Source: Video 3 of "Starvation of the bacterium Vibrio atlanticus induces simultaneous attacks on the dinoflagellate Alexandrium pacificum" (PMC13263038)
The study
The authors co-culture the bacterium Vibrio atlanticus LGP32, or its culture supernatant, with Alexandrium pacificum ACT03, a flagellated single-celled alga isolated from the Thau lagoon (France). They compare bacterial cultures of different ages and count motile, non-swimming and lysed algae under the microscope.

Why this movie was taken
To look closely at individual algal cells early in the interaction. The caption says the algae are exposed to Vibrio supernatant and filmed under a confocal microscope; the text cites the movie when describing a 36 h Vibrio culture in Zobell medium, so the exact preparation, and whether bacteria are present, is unsure. Single greyscale panel, apparently transmitted light, with no fluorescent marker visible. The two large dark round bodies are the algal cells (25 to 40 µm according to the paper). No scale bar, clock or frame interval is given, and many frames are repeats, so playback speed may not be real time. The algal culture is not axenic.

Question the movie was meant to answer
How do the algal cells move and look, including their flagella where visible, during exposure to the supernatant, and do the two cells differ?

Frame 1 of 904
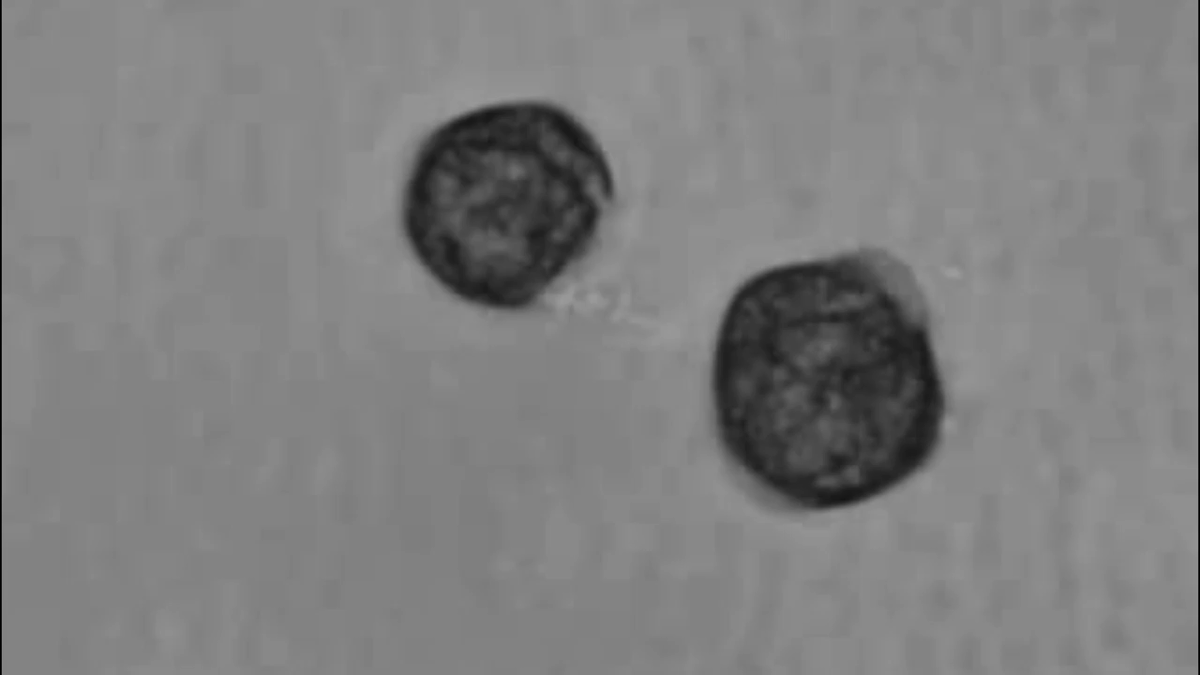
Two cells of Alexandrium pacificum, an armoured dinoflagellate, are being exposed to material from a Vibrio culture. In this genus, cellulose plates lie in flattened vesicles beneath the plasma membrane and form the theca. A ribbon-like transverse flagellum beats in the girdle groove (cingulum) and spins the cell, while a longitudinal flagellum trails from the ventral groove (sulcus) and helps push and steer. The experiment asks whether bacterial products disturb this motility or the cell's covering, before or alongside lysis.

Both cells are still compact and full: their dense, granular interiors, probably packed with pigmented plastids and reserves, reach a continuous dark edge, so neither has visibly emptied. The smaller cell has a notch in its margin, probably where the cingulum meets the outline. Faint, beaded material extends from near this cell toward its neighbour; it could be part of a flagellum, mucus or attached particles, and only movement will help separate these. The larger cell carries a pale, translucent cap on one side, which may be a lifted thecal or membrane layer, extruded material, or simply an out-of-focus part of the cell. The cells therefore already look different, but one frame cannot show whether either is swimming, or whether the supernatant caused the difference.

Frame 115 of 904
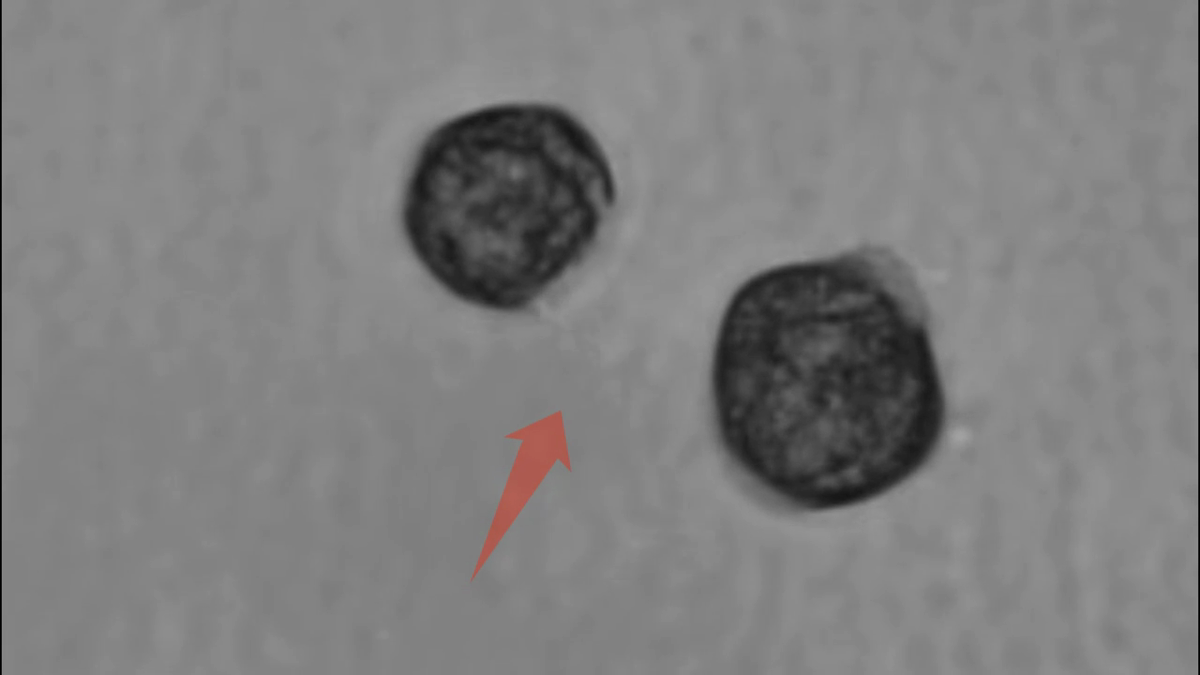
The smaller cell is probably still beating its longitudinal flagellum, yet it rocks on the spot instead of swimming. The faint material at its margin, which the authors' arrow now indicates, keeps its base at one spot on the cell. Its outer part changes repeatedly: extended toward the neighbour at first, then short, nearly lost from view, branched-looking and short again. Passive mucus or attached particles would more likely drift or hold their shape, so this favours a flagellum moving in and out of focus, its beading or branching perhaps a blur of several beat positions.

The cell's granules and notch turn together by up to about 7°, snap back within a few frames, then turn partly again, while the larger cell beside it turns by less than 1°. Image jitter would move both, so the smaller cell is probably being twisted by flagellar force against a hold such as glass or mucus. It still does not make the full spin expected of a freely swimming cell. The larger cell's pale cap neither grows nor detaches. Both remain full, so loss of swimming here is not explained by visible lysis; whether the supernatant caused it needs an untreated control.

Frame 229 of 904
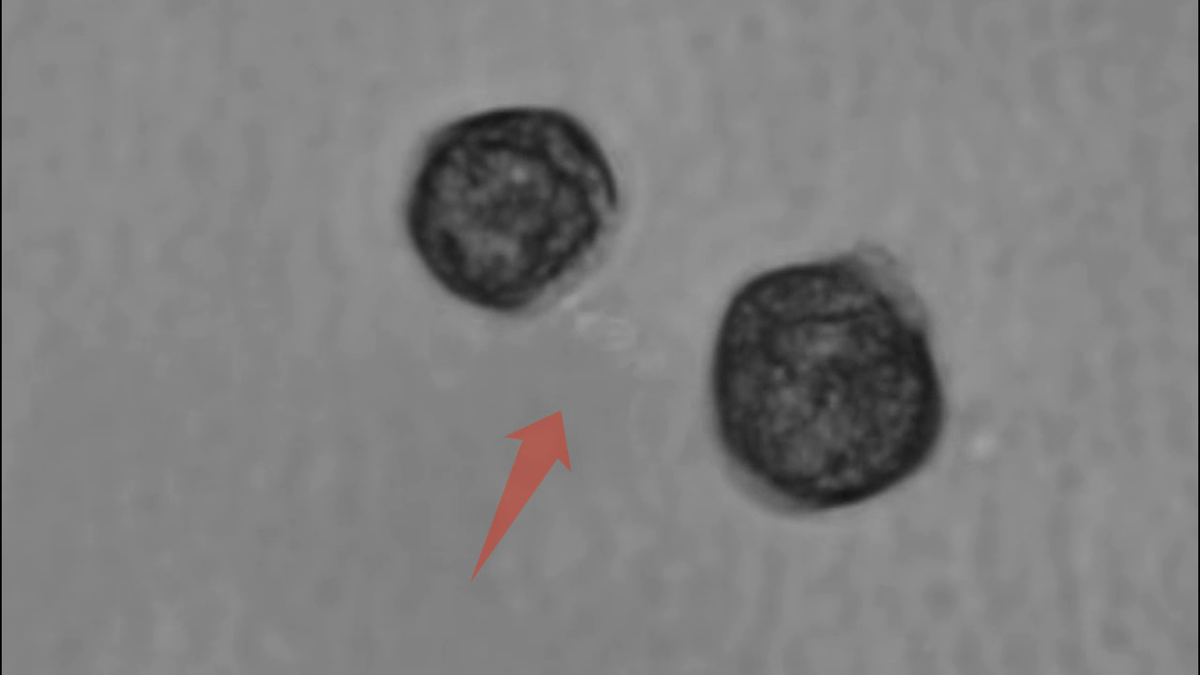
The smaller cell is rocking more strongly, and its probable longitudinal flagellum is still attached. It snaps back once early on, then turns slowly until it stands about 16° from its starting orientation, and swings roughly 10° back by the end. The larger cell turns by less than 1° throughout, so this is the smaller cell's own movement, probably flagellar force working against a hold on the glass or in mucus, or possibly local flow acting on it alone.

The strand is a short stub at first, almost disappears around the largest turn, then returns from the same part of the margin and ends extended toward the neighbour, with a wavy or looped outer part, as the cell swings back. The recovery argues against shedding and fits bending waves along an axoneme, which would need ATP and working dynein. The turn may also carry the strand out of focus, and a tethered strand stirred by flow remains possible. Repeated frames prevent a beat-rate estimate.

A free particle beside the larger cell drifts outward in uneven steps. The larger cell shows no clear flagellum; its cap looks a little more ragged, but a focus change could explain that. Neither cell visibly empties.

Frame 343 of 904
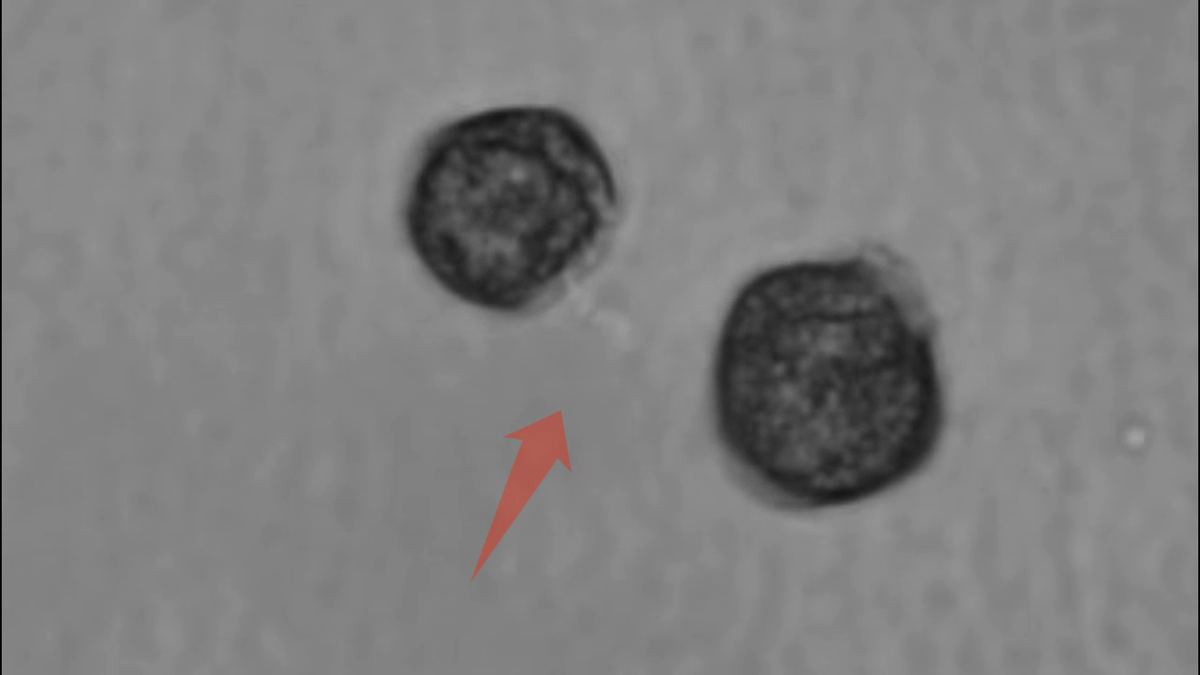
The smaller cell is still bending its probable longitudinal flagellum, which fades from view, reappears as a stub, lengthens into a zigzag strand almost reaching the neighbour, then looks short again. The base stays put while the visible length rises and falls, so the flagellum is probably sweeping through the focal plane rather than growing and retracting. The zigzag is what a travelling bending wave would produce.

The cell snaps about 8° one way early on and returns within a few frames, then makes a slower swing of about 3° out and back. That elastic return suggests strokes tugging on a body held to the glass or by mucus. A translucent, granular strip beside the flagellar base also shows more clearly; it may be the groove region, part of the transverse flagellum, or secreted material.

The larger cell stays full, but it is no longer quite still: late in the interval, about when the neighbour's strand is longest, it turns by about 4° while the smaller cell turns the opposite way. A push from that strand, shared flow or a flagellum of its own could do this. Its cap's overall extent is unchanged. The free particle leaves in sudden jumps between pauses, so flow here is irregular.

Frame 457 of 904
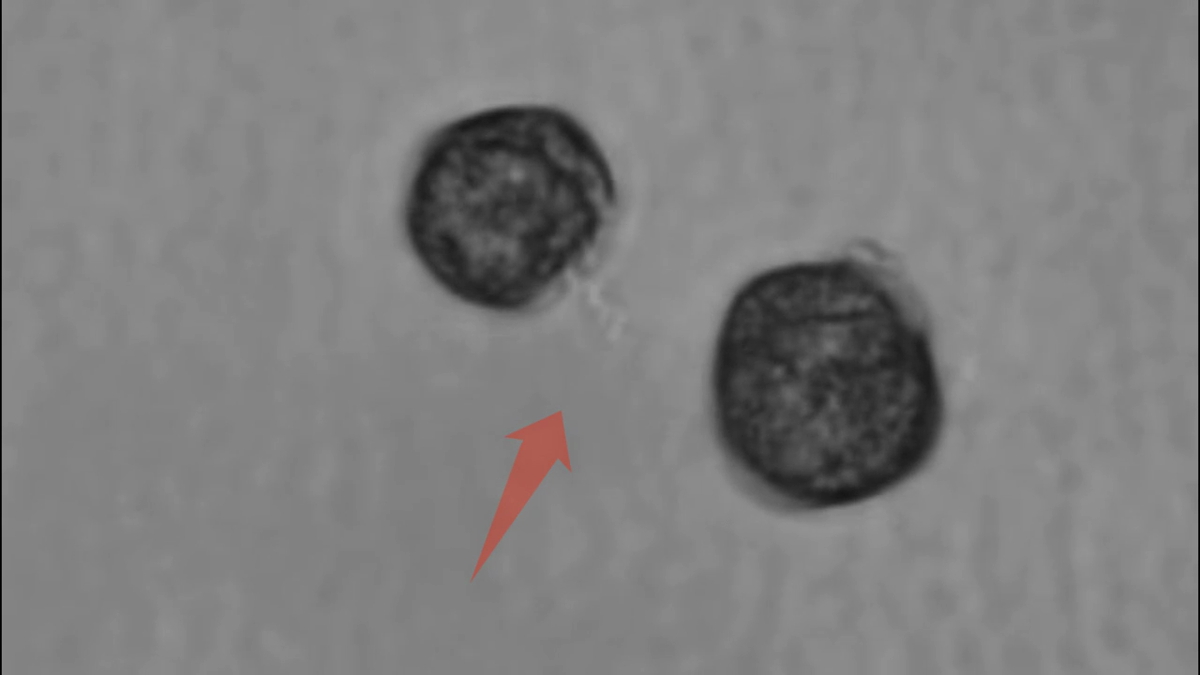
The smaller cell keeps moving its probable longitudinal flagellum, and the beat now shows a change in direction as well as in visible length. From a fixed base, the strand first stretches in a kinked line toward the neighbour and shortens. It then swings to a steeper angle, shortens again and ends as a wavy strand pointing past the neighbour. This back-and-forth swing is hard to explain by steady flow and fits active bending, though irregular stirring of a tethered strand could look similar. The body does not travel and rocks by only about 3° now, much less than before, although the strand is as clear as ever. The larger rocking may therefore have come partly from the transverse flagellum, or the hold on the cell may have tightened.

The larger cell stays full and settles back by 2–3° from its earlier slight turn. A fine curled edge on its cap repeatedly changes outline and now looks like a small loop. This may be a loose membrane or mucus edge, or possibly part of its own flagellum; small focus shifts could also contribute. The cap keeps its overall extent even as this edge changes.

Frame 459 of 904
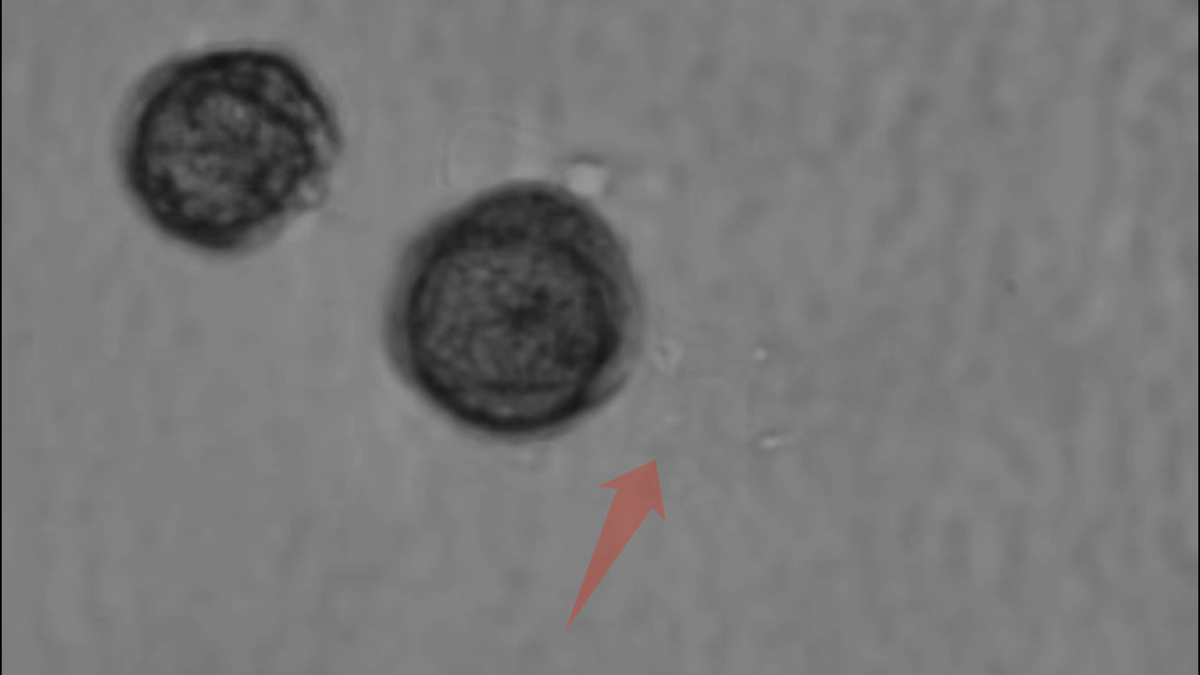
This is probably a cut to another clip, so the cells' sudden joint displacement is not swimming. The smaller cell looks like the same one: its notch, granules and orientation match. Its neighbour is probably the earlier larger cell, now about a tenth closer although neither cell looks smaller, so it has moved relative to the smaller one at some unseen moment. It may also have turned, because a line once near one end of its interior now lies near the opposite end, but a different focus could alter that pattern too.

Both cells still have dense, granular contents, so neither has visibly lysed. The larger cell now has a dark inner boundary inside a paler rim, perhaps cell contents drawn back from the theca, or a focus effect. A pale body at its margin and a faint ring nearby could be extruded membrane or mucus; the smaller cell also has a small clear body beside its notch. The arrow now marks faint material beside the larger cell, with small specks farther out. These could be flagellar pieces, bacteria or debris. The smaller cell's strand is not visible, but one frame cannot show loss.

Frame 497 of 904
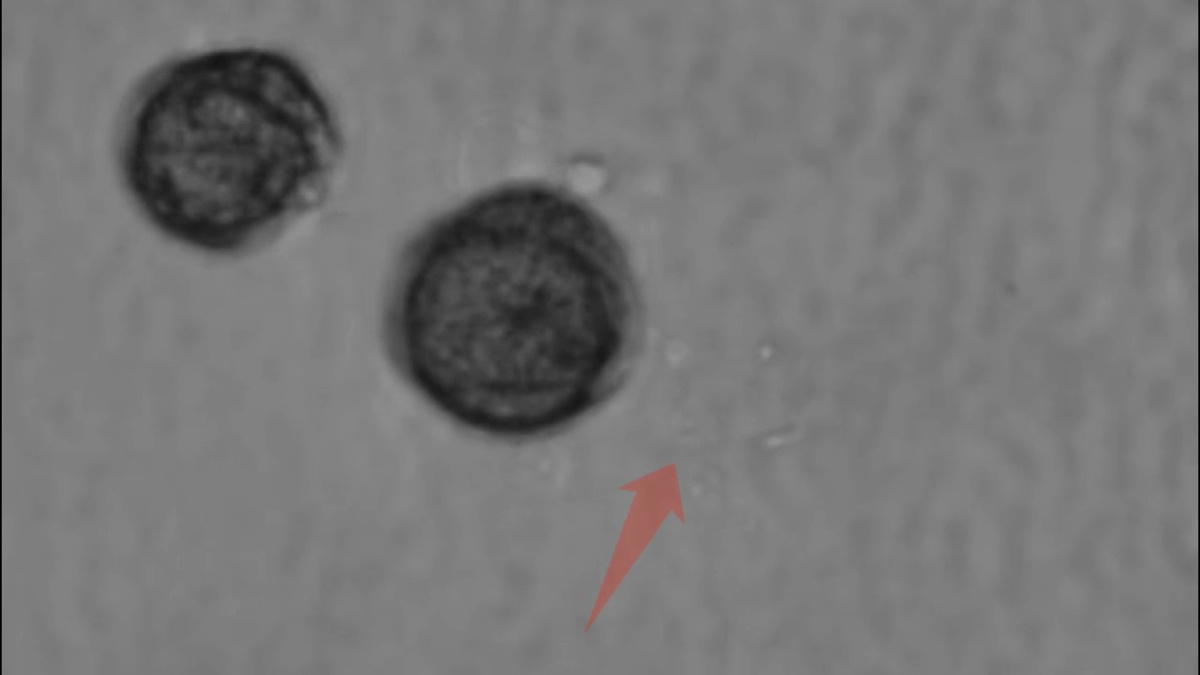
The larger cell is probably losing contact with loose material around it rather than moving anything actively. The faint particles beside it, the wisp beneath it and probably the pale ring near its margin all shift a little in the same general direction, while both cells hold their position and orientation. Shared drift fits slow flow past cells resting on or stuck to the glass, and shows no self-propelled path that would identify the particles as swimming bacteria.

The authors' arrow advances with this drift, so its target may be a free object, perhaps a shed flagellum or a fragment of membrane or mucus. No attachment to the cell or bending wave can be resolved, so shedding remains a guess. An elongated particle looks longer and slightly tilted by the end, as a tumbling rod or fragment could.

The smaller cell's strand stays out of view throughout, which weakly suggests a pause, loss or different focus. Both cells remain full, with no sign of lysis.

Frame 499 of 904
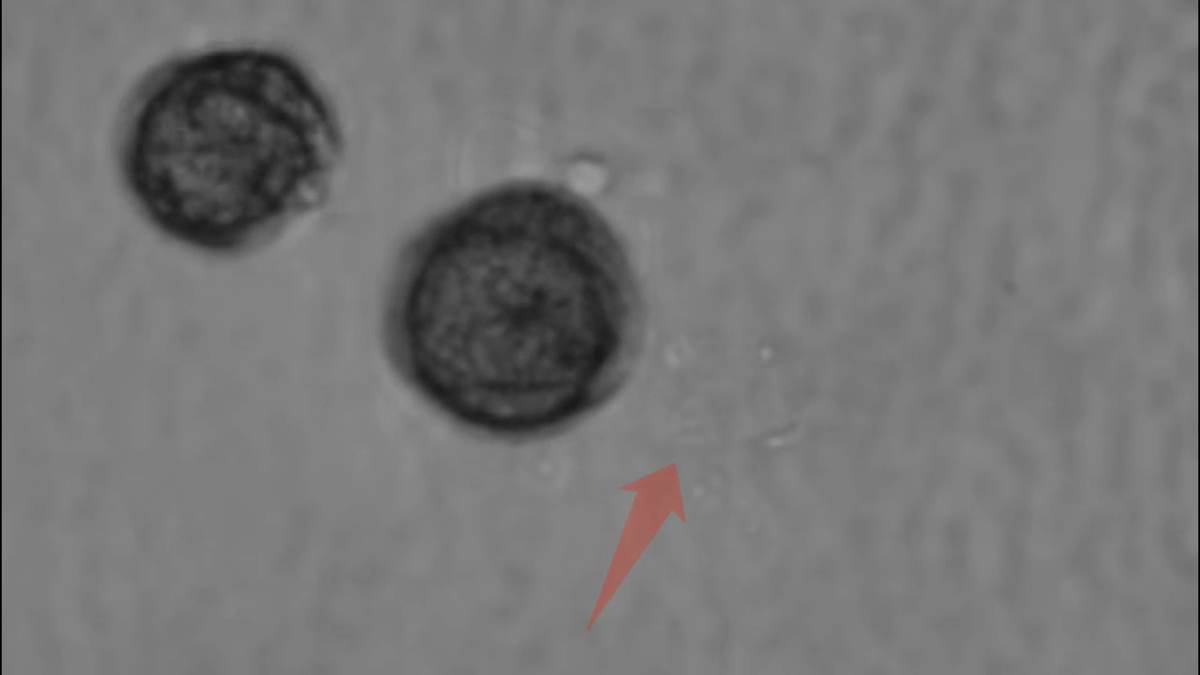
Neither cell visibly changes over these two frames. Both hold their position and orientation, and the larger cell keeps its full, granular interior, the line near one end and the paler rim outside its dark boundary. The pale body also stays at its margin. An interval this short cannot rule out slow swelling or leakage, but it shows no sudden rupture or discharge of contents.

The faint material between the larger cell and the specks looks slightly more broken up near the arrow, while the nearby speck and the elongated particle barely move. This could be a thin strand or mucus fragment passing through focus, but the difference is close to frame-to-frame flicker, so it is not evidence of a flagellar beat or of shedding. The smaller cell's strand is still not visible, which adds little to the earlier choice between pause, loss and focus.

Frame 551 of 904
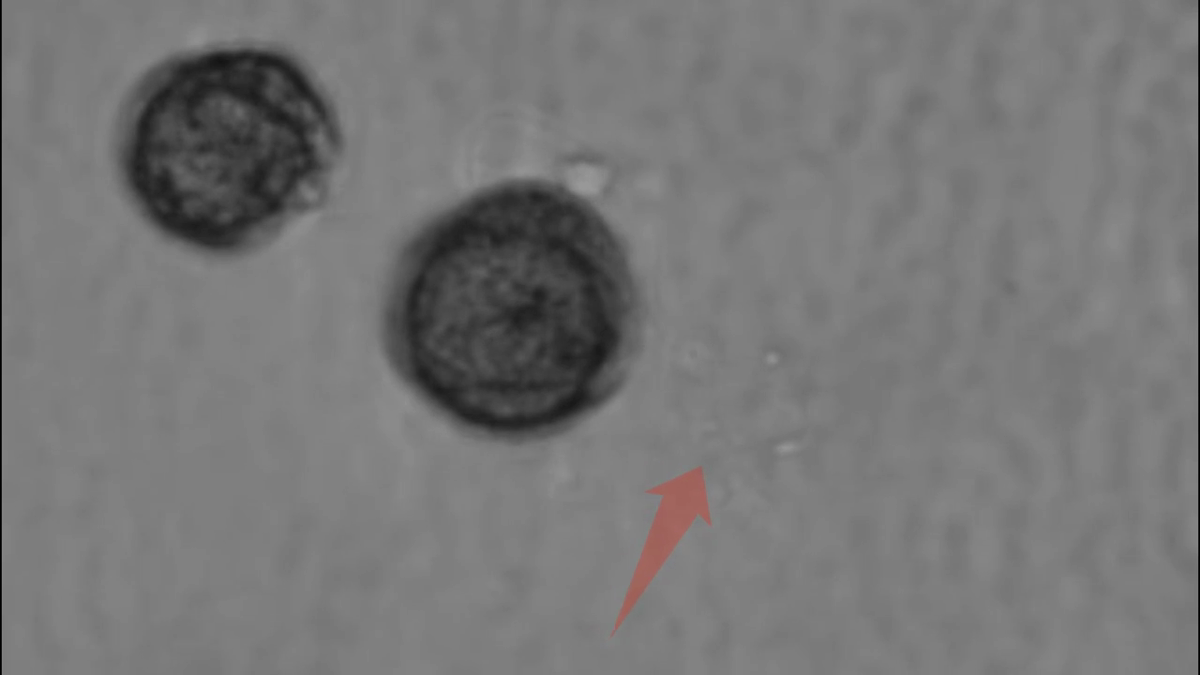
The larger cell is still being left behind by loose material around it, while both cells keep their place and orientation and neither shows spin, swimming or visible emptying. The pale body stays fixed to the larger cell's margin as the free objects drift away, so it is probably attached there, as a membrane bleb or mucus blob would be.

The drift is slow and outward but not uniform: the small ring-like particle and the wisp nearest the cell move about three times as far as the speck, so the gap between ring and speck narrows. Flow that varies with depth above the glass could do this, and none of the paths suggests a swimming bacterium. The elongated particle ends shorter and more compact, which fits passive tumbling or a change of focus.

The authors' arrow keeps following this drift. Its target remains too faint to show a flagellar shape, beat or attachment, so a shed flagellum is possible but not demonstrated. The smaller cell's strand does not reappear and the cell no longer rocks at all, which strengthens a pause or loss, although focus could still hide the strand.

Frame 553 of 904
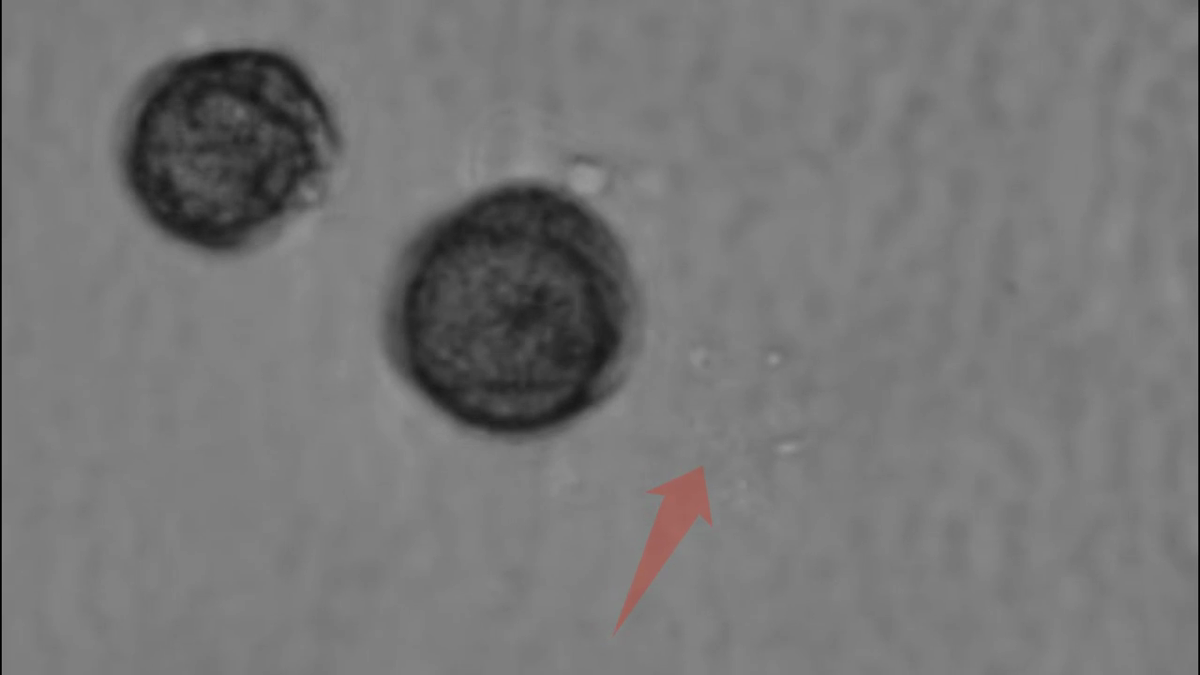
The two cells do not visibly change over these two frames. Each holds its position and orientation, and the larger one keeps its full interior, the line near one end and the pale body at its margin, so there is no sign of sudden rupture or of a stroke strong enough to move either cell. Their internal granules look slightly softer, but both cells soften together, so a small focus or compression change explains this better than movement of organelles.

The loose material beside the larger cell continues its uneven outward drift. The small ring-like particle shifts a little and looks more compact, while the speck and the elongated particle barely move. This still fits objects carried at different depths, without the independent paths expected of swimming bacteria. The faint material near the arrow also seems to shift, but shows no resolvable strand, bending wave or attachment, so it adds no evidence for a shed flagellum. The smaller cell's strand remains out of view.

